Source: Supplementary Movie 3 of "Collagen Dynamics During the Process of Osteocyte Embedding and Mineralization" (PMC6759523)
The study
The authors grow primary calvarial (skull bone) cells from 7-8 day old transgenic mice in osteogenic medium (ascorbic acid and β-glycerophosphate), in which they can form mineralized bone nodules, and film collagen and cells for up to two weeks.

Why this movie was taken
It is the day 4 to day 8 segment, called the intermediate stage, of a longer recording of one field containing a forming bone nodule. Left panel: GFP-collagen (GFPtopaz-tagged proα2(I) type I collagen), grey scale, brighter where there is more tagged collagen. Right panel: DIC of the same field, showing the cells. The mice also carried a red tdTomato reporter, not shown here. Widefield epifluorescence, 20x objective, best-focus plane from five, one image every 30 min; frames were aligned by translation. Medium was refreshed every 48 h. The GFP channel of the full-length movie was gamma adjusted (0.5), so brightness may not be linear. Arrowheads mark two places singled out by the authors. Clock in days; scale bar 40 µm.

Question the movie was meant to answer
How, if at all, do the amount, arrangement and position of the collagen and the cells change over this period, inside the nodule area and around it?

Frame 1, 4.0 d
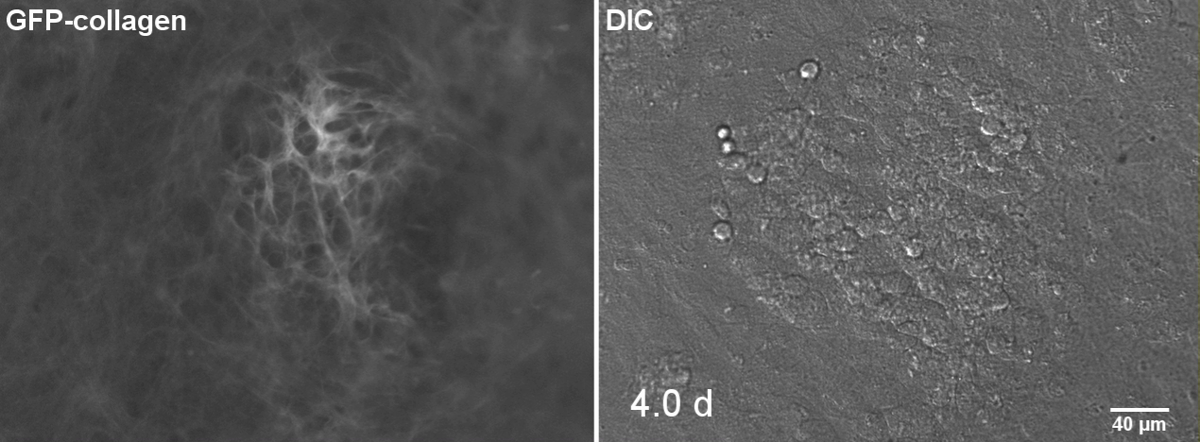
Osteoblasts build bone by secreting type I collagen, which assembles outside the cell into fibrils and bundles that are later mineralized. Ascorbic acid supports the hydroxylation that stabilizes the collagen triple helix, and β-glycerophosphate supplies phosphate for mineral. Some osteoblasts become surrounded by their own matrix and turn into osteocytes, each sitting in a lacuna. Here the tagged α2(I) chain reports where collagen has accumulated, though it cannot separate fibrils from collagen still inside cells, and it does not report mineral. The recording asks whether this matrix simply piles up or is also moved and reshaped by the cells while they become embedded.

At day 4 the culture has already formed a young nodule. Cells are crowded into a granular, raised-looking mound in DIC, while the surrounding layer is flatter. Within part of that mound, collagen forms a mesh of thick, branching bundles around dark, roughly cell-sized spaces, brightest at one end. These spaces are probably occupied by cells, making them candidate early lacunae, but DIC does not resolve a cell in each one. Collagen outside the mesh is faint and wispy, so strong matrix assembly is local. The few round, refractile cells at the mound's edge could be dividing, dying or loosely attached.

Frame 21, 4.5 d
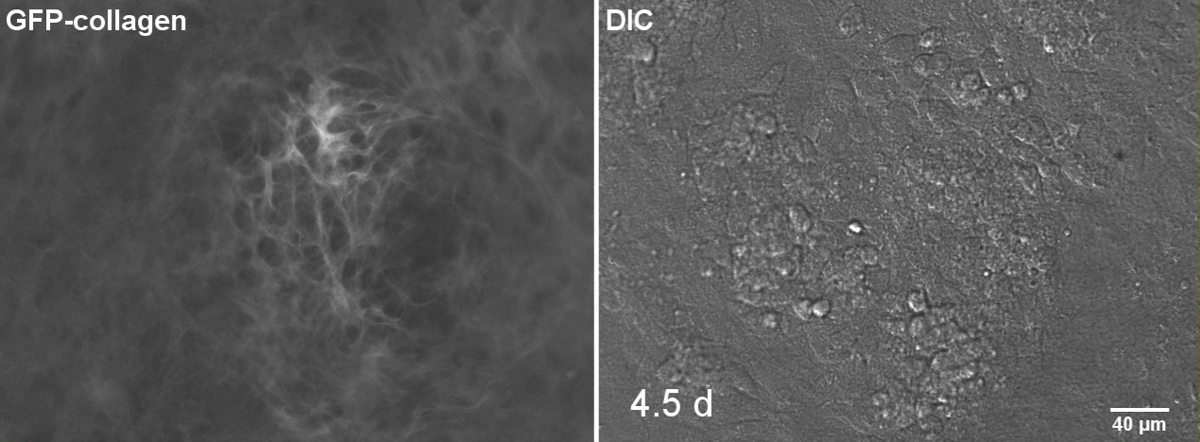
The collagen scaffold stays put while the cells around it rearrange, so over this half day matrix and cells behave as two layers with different mobility. The same thick bundles and most of the same cell-sized spaces can be recognized at both times, with small shifts in spacing. This persistence suggests bundles held by many attachments, and probably by cross-links. Faint collagen gains a little around the mesh, especially beyond its dimmer end, hinting at modest new assembly, though a small focus change and a slow rise in background could contribute.

The cells instead redistribute: the broad granular mound resolves into separate clusters beside and beyond the mesh, leaving a smoother zone over part of it. Migration and cell–cell adhesion probably drive this, though cells within or beneath the matrix may be hidden in DIC. Round refractile cells change position or disappear within hours. One cell near the mound's centre blebs into small vesicles at about 4.2 d and within half an hour is a single smooth round body, which then stays round for hours. Blebbing followed by rounding suggests apoptosis, so some cells may be lost rather than embedded.

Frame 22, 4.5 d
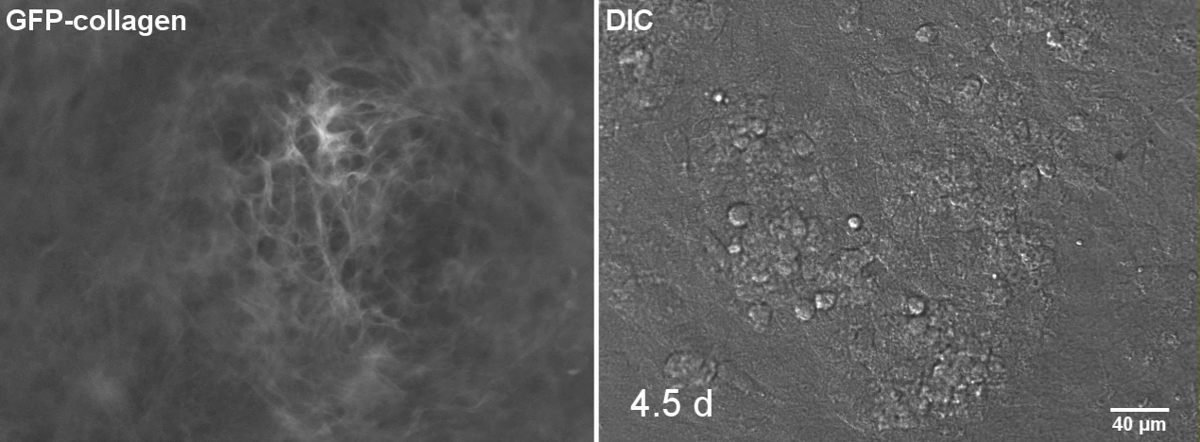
Over this short step, half an hour at one image every 30 minutes, the nodule's collagen framework holds while the cells beside it keep moving. The oblique central bundle, its side branches and the larger cell-sized spaces flanking it keep their shapes and positions to within about a micrometre. The whole field brightens a little at once, including the collagen-poor surroundings, which is too sudden and too general for secretion and so probably reflects focus or exposure. Secretion may well continue, but any net assembly in half an hour is too small to see here.

The cells turn over faster. Several rounded cells at the nodule's far margin are gone or displaced, a rounded cell now stands out at the edge of the central cluster, and a few others stay in place. Rounding could reflect division, detachment or early death, and these frames show neither daughter cells nor clear fragmentation. The spaces' stability suggests the surrounding bundles preserve them, whether or not each holds a cell.

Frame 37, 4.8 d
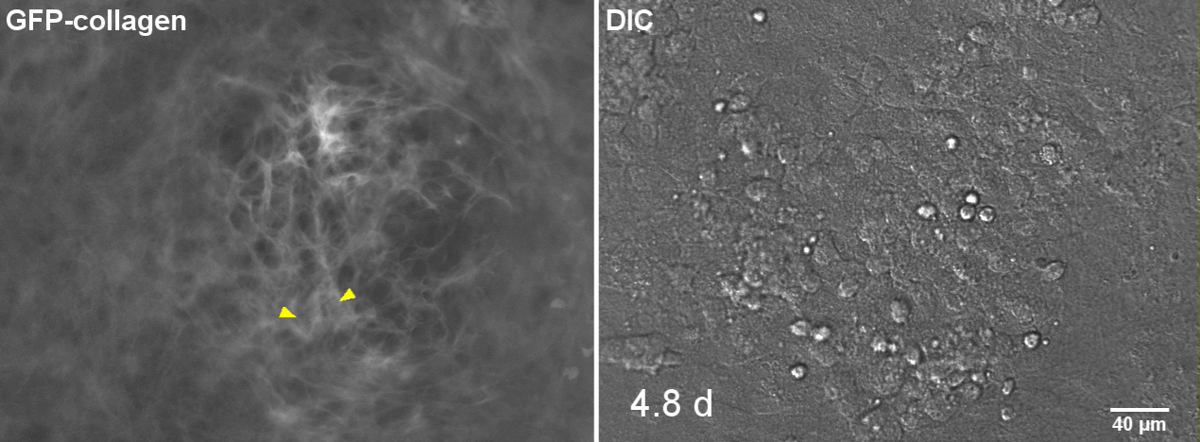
The nodule is now extending its collagen scaffold outward while its older core persists. Over about 0.3 days, fine strands become distinct on the formerly dark side of the mesh, curving around new cell-sized spaces, and the dim end broadens into several short bundles where the arrowheads point. These strands sharpen gradually, so osteoblasts there are probably adding fibrils or gathering existing ones by pulling; better focus could contribute. The main bundles and larger spaces remain recognizable, but the remodelled lower end qualifies the earlier idea of a fixed scaffold: the mesh is stable at its core and changeable at its margins.

The cells loosen from compact clusters into scattered individuals, some lying over or beside the newly visible network. Rounded, refractile cells become common. Near the nodule's centre, neighbouring clusters of small bright vesicles appear at about 4.7 d and within an hour give way, at the same place, to a tight group of smooth round bodies. Blebbing followed by condensation makes apoptosis the likelier reading, and division less likely, though gain and loss of cells still cannot be tallied.

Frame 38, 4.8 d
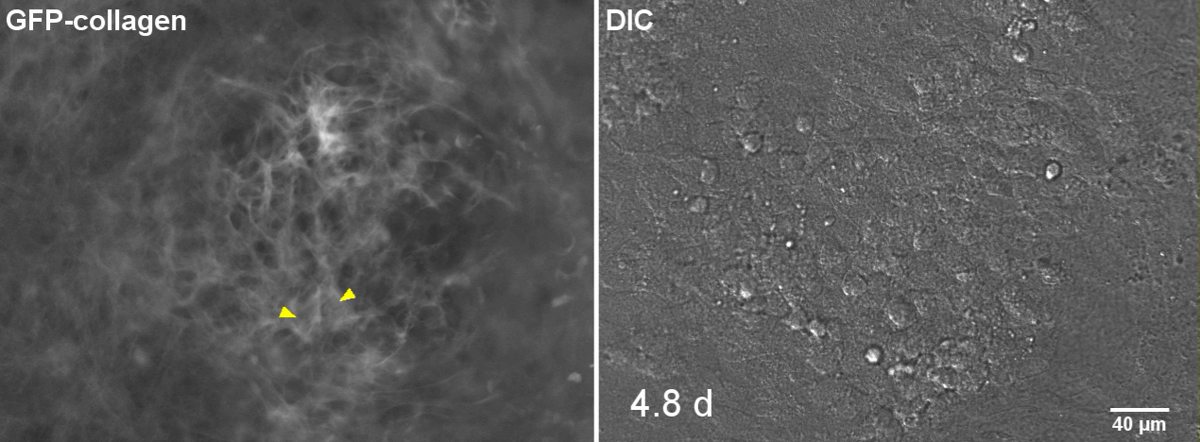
The nodule loses most of its rounded surface cells within a single half hour, while its collagen network keeps its arrangement. Rounded, refractile bodies vanish across the nodule together, including the tight central group, leaving a flatter, granular layer. Such synchronous loss suggests poorly attached or dying cells being washed off. The diffuse fluorescence outside the mesh falls in the same frame, as fresh medium with less background would produce, so a medium change is the probable trigger. Cells that merely respread cannot be excluded.

The core and the bundles at the arrowheads hold their positions to within a micrometre, so the scaffold does not depend on the lost cells, which were probably lying above it. On the sparse side, the long oblique strand and its neighbours change sharpness and outline, and compact bright patches appear beside them. So abrupt a change is better explained by a new focal depth and cleared background than by remodelling. The patches could be collagen-rich cells or debris scattered at the margin, since a few similar bodies already lay beyond it.

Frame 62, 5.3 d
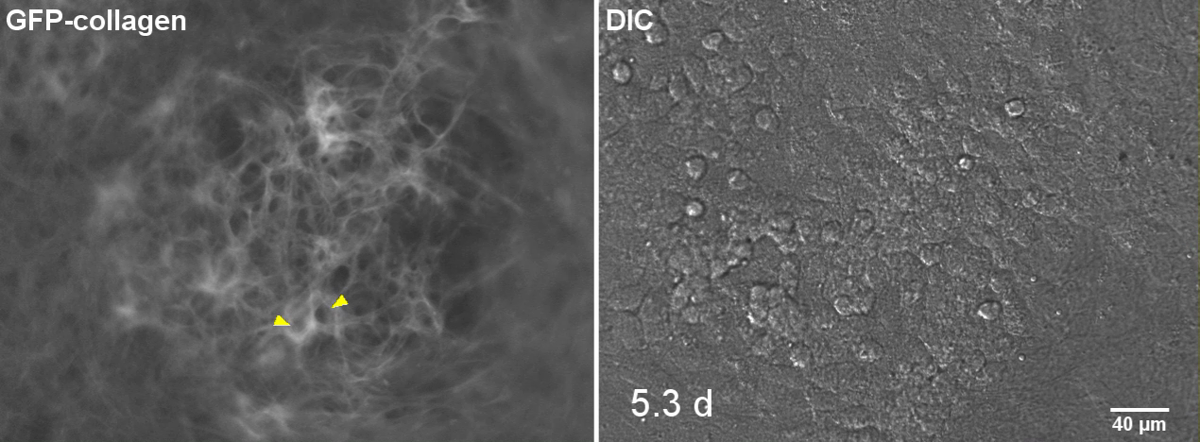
The nodule is enlarging its collagen scaffold and stretching it outward, so matrix is being both added and moved. From about 4.9 d the mesh widens by roughly 2%: the core shifts by no more than about a micrometre, while bundles at the arrowheads, on the neighbouring flank and toward the upper margin move 4–9 µm outward in different directions. Spreading or crowding cells could push it, or cells at the margin could pull it; a common drift or focus change would not make the margins diverge. At the arrowheads, tagged collagen gradually condenses into a thick, hooked bundle beside a dark, cell-sized space, about 11 µm wide, that becomes better defined. On the flank, haze gathers from about 5.0 d into a star-shaped focus of converging strands. A curved strand comes to outline another large space by 5.1 d and persists, and a new arm of strands extends beyond the upper margin. Local secretion and gathering of fibrils could both contribute.

Rounded, cobblestone-like cells become more prominent over the flank where the star forms, while the marginal cluster disperses. This makes them plausible builders or pullers, but DIC does not show them contacting those strands, and no cell can be seen being embedded.

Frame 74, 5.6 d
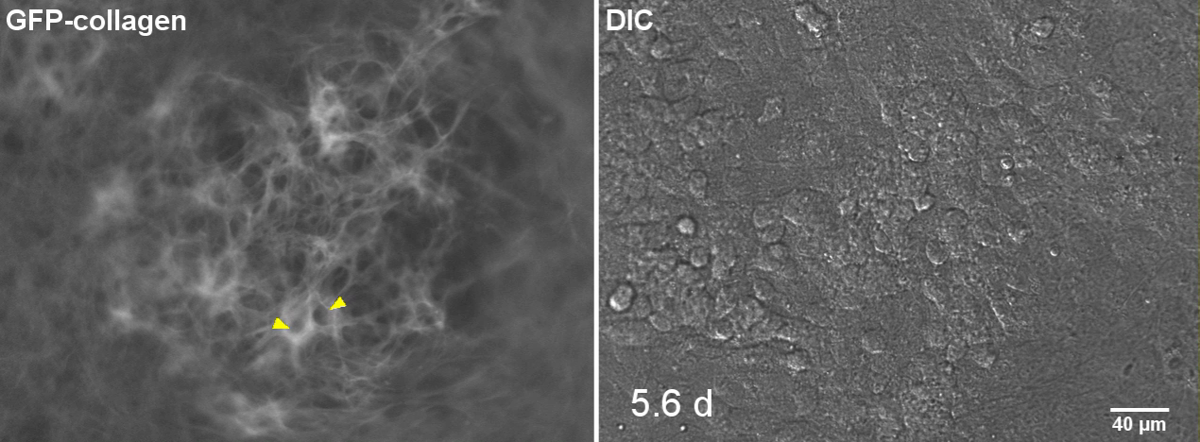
The nodule is drawing its collagen margin into straighter lines as the mesh goes on stretching outward, mostly along one axis, by about another 2%. The core moves about a micrometre while strands on opposite margins separate by several. At the arrowheads, the hook gradually becomes a focus of converging strands. From about 5.4 d, fibres radiate away from the core, and an oblique bundle sharpens toward the interior as the dark, cell-sized space beside it narrows. Straightening, convergence and stretch together suggest tension, probably from cells gripping fibrils through integrins and contracting, although secretion could thicken the bundle and focus could sharpen it. That space narrows while the rounder one at the arrowheads persists, so such a space is not necessarily a permanent lacuna, but some are protected. Farther out, beyond the flank, faint strands begin to outline other spaces, so matrix organization is not confined to the original mesh.

On the flank, cells merge from separate rounded bodies into broader, closely packed groups, leaving smoother gaps between them. Many round cells shift or lose their bright outlines within hours, so some are probably respreading, though detachment remains possible.

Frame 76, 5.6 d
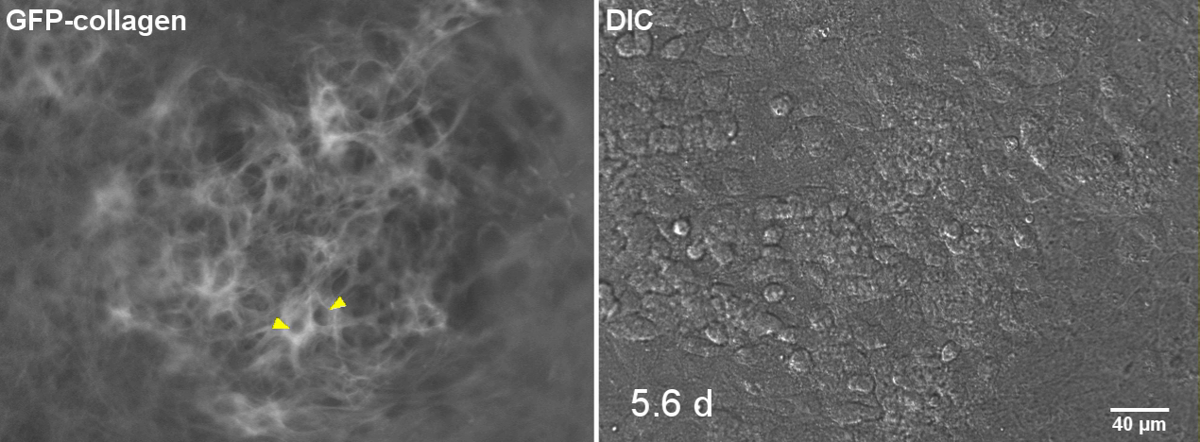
The nodule's collagen network holds its arrangement over this short step, about an hour, while the cells beside it rearrange visibly. The hooked bundle at the arrowheads, the two dark spaces it borders and the star-shaped focus on the flank keep their positions and outlines, so the tension inferred earlier is either balanced by anchorage or too slow to move them much here. Tagged collagen brightens and looks crisper across the whole mesh, mostly within one frame, and the surroundings brighten too. Secretion could hardly do that in half an hour, so a change of focus or exposure is the likelier cause.

On the flank, cells pack into more continuous cobblestone groups with distinct edges, probably through cell–cell adhesion. The large refractile cell at the outer margin is no longer distinct, while an irregular cell in the smoother gap rounds up almost in place. It could be entering division or loosening its attachments, but no daughters or fragments are visible. Neither the packing nor the rounding distorts the bundles, so these surface cells probably grip the scaffold weakly, or pull too slowly to register within an hour.

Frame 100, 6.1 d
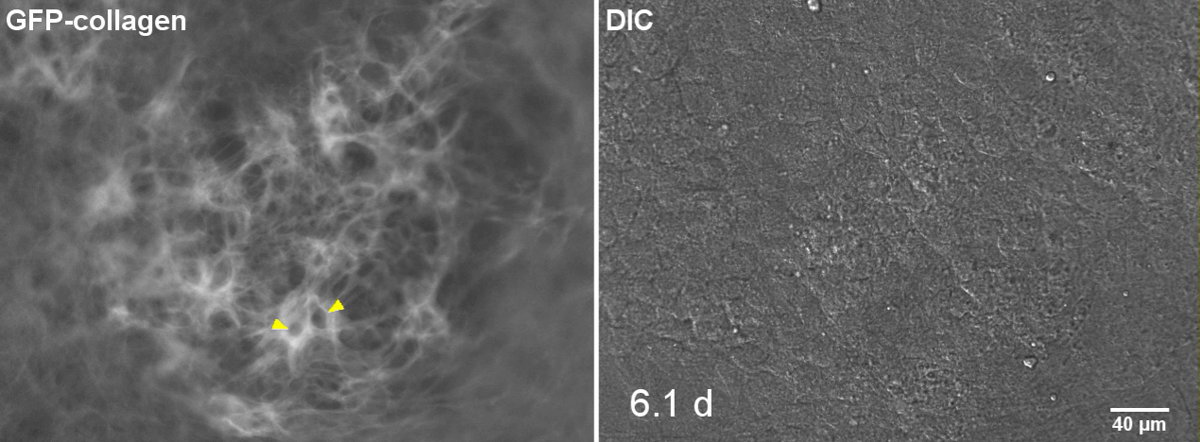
The nodule encloses two cell-sized spaces at the arrowheads and thickens its mesh while the rounded cells above it vanish. The pocket inside the hook becomes a round space about 9 µm across, ringed by collagen on all sides, next to the slightly larger one already present, about 11 µm. Collagen walls of this size could enclose a cell each, so both are candidate lacunae. Collagen gains brightness over its surroundings and strands sharpen on the sparse side, fastest until about 5.8 d; faint strands also emerge beyond that margin. The outward stretch slows and stops by about 6.0 d. Continued assembly is plausible, though part of the sharpening could reflect better focus.

The cobblestone groups first loosen into rounded cells and small clusters, then largely disappear by 5.9 d, leaving a flat, finely granular layer through 6.1 d. Detachment, respreading or a DIC focus change could each contribute; the loosening beforehand suggests that focus is not the whole explanation.

The arrowhead focus and flank star neither recoil nor scatter after this loss, which weakens the earlier suggestion that the cobblestone cells were pulling the star together. Cross-links, attachments, or spread or embedded cells that DIC does not resolve probably hold it.

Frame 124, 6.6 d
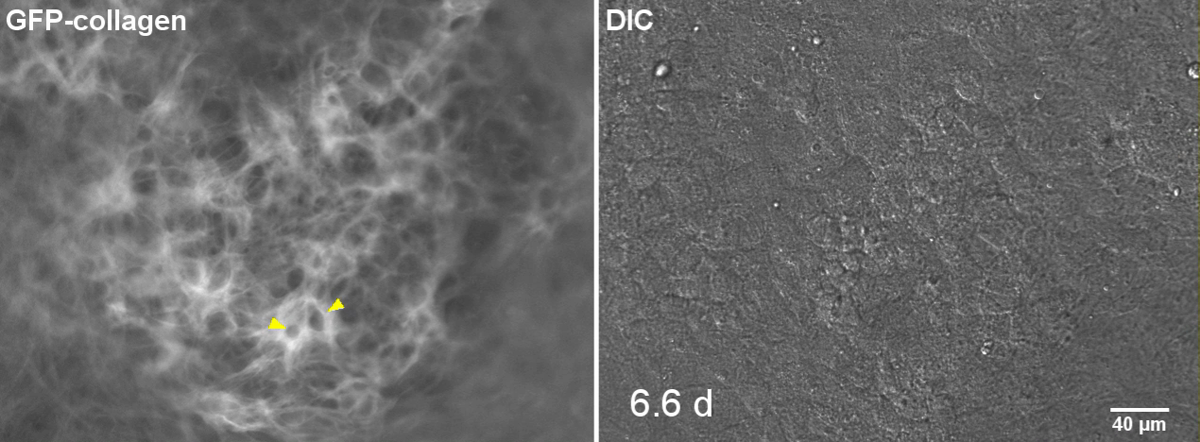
The nodule keeps adding collagen to a fixed plan, thickening its walls rather than rearranging them. The arrowhead spaces, the flank star and the rounded spaces beside it shift by only about 2 µm over half a day, and fine parallel strands still span a larger dark space above the flank. Over the same time the mesh brightens steadily while the collagen-poor surroundings change little, so its excess over them grows by about half on the displayed scale. A gradual, place-specific rise like this fits net deposition better than focus, although the gamma adjustment prevents a true amount. Straight strands suggest tension balanced by firm attachments. Beyond the mesh's sparse margin, thin strands also gather into a small separate focus.

The cell layer stays mostly flat and granular. A few small refractile bodies come and go, and by 6.6 d some rounded cell outlines are again distinct over the nodule's centre. Those cells could be rounding up, arriving or coming into focus. Matrix accumulates here without a visible cobblestone layer, so the collagen probably comes from spread cells, or from cells inside the nodule that DIC does not resolve.

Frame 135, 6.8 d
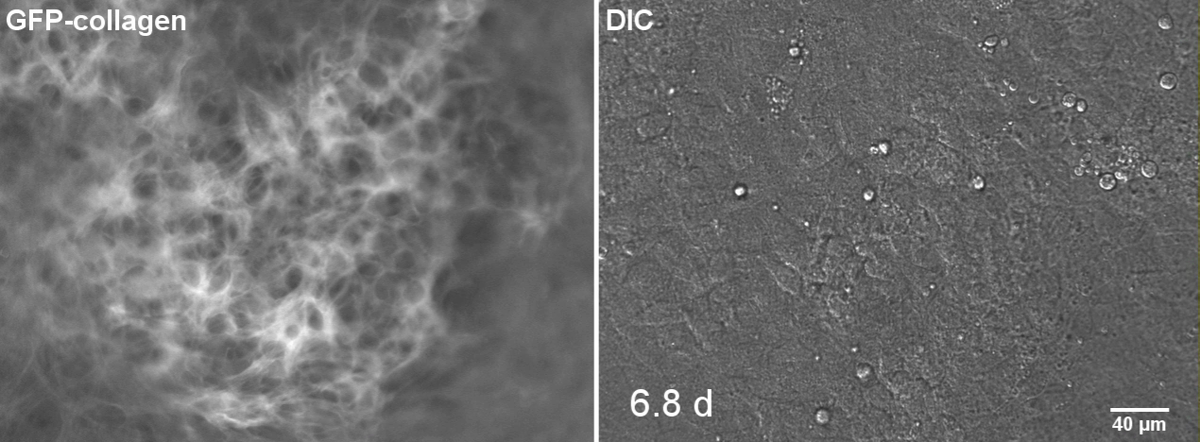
The nodule goes on gaining collagen beneath a surface layer where many cells round up and some die. The mesh brightens faster than its surroundings, its walls thicken around rounder spaces, and the whole network draws inward by about 1%, reversing part of its earlier stretch. Cells contracting a matrix they are still building would do this, though a focus change could contribute. The arrowhead spaces keep their places within it, and at the outer margin a dark pocket becomes clearer beside the mesh.

From about 6.7 d, rounded, refractile cells appear a few at a time, then become common by 6.8 d, especially over the far margin. At several sites, a cluster of small vesicles gives way within about an hour to a compact, bright body, and similar clusters are now visible elsewhere. Blebbing followed by condensation makes apoptosis likely. One such body near the nodule's lower edge begins as vesicles and then stays round for about four hours, longer than most cells remain rounded in mitosis. These deaths leave no matching gaps in the collagen, so the dying cells were probably not structural supports or embedded osteocytes.

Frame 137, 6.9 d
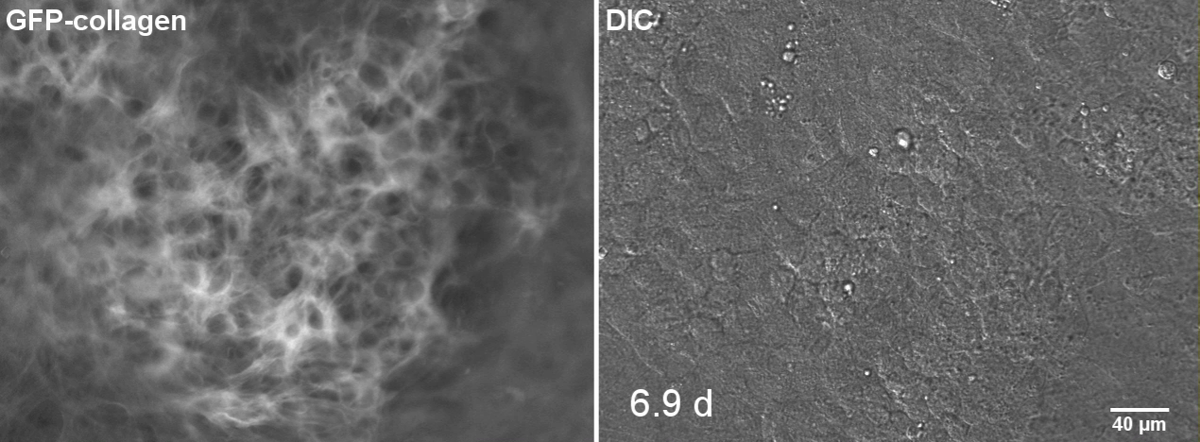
The nodule loses most of its rounded surface cells within about half an hour, while its collagen scaffold stays in place. Bright bodies over the centre, lower edge and far margin vanish almost together, leaving mainly a depleted vesicle cluster at the far margin; the following half hour brings much less change. Such abrupt, widespread loss fits dead or weakly attached cells being washed away better than each being engulfed by neighbours. It comes about 49 hours after the similar loss near 4.8 d, matching the 48 h feeding schedule, and diffuse fluorescence outside the mesh drops in the same frame both times, as clearer fresh medium would cause. A medium change is therefore the probable trigger.

Some remnants hold on: a vesicle cluster beyond the upper core thins to fewer, brighter beads, consistent with continuing apoptotic breakdown, and a refractile body persists near the centre.

The arrowhead spaces, surrounding bundles and flank star keep their arrangement. The network dims and sharpens together with the background, pointing to clearing and focus rather than lost collagen. The scaffold evidently does not depend on the lost cells.

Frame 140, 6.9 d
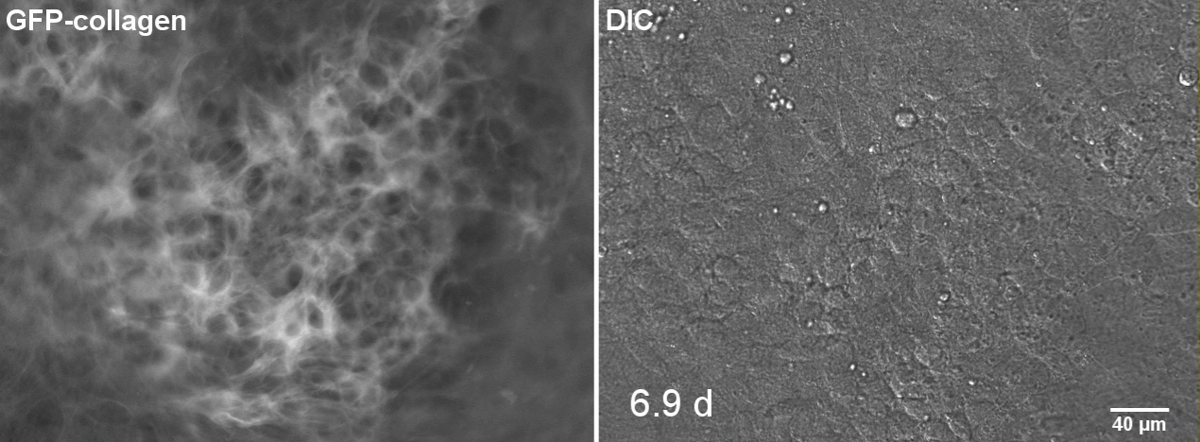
The nodule holds its collagen scaffold still while the last surface remnants keep breaking up and drifting, so the large loss of rounded cells was not followed by any delayed relaxation of the matrix. Over about an hour and a half, the paired arrowhead spaces, the flank star and the fine strands spanning the larger dark spaces keep their positions and shapes. Collagen turnover could continue at this scale without being visible; the slight general softening fits focus better than loss.

The vesicle cluster beyond the upper core dwindles to a few beads, as expected for a late apoptotic remnant dispersing. The refractile body near it stays roughly in place but changes between lobed, granular and smooth round forms, ending broader and less bright. Blebbing and swelling of a dying cell would explain this, although a focus change could contribute and no daughters appear. Elsewhere, small bodies shift or vanish without disturbing nearby bundles, so they are probably loose on the surface.

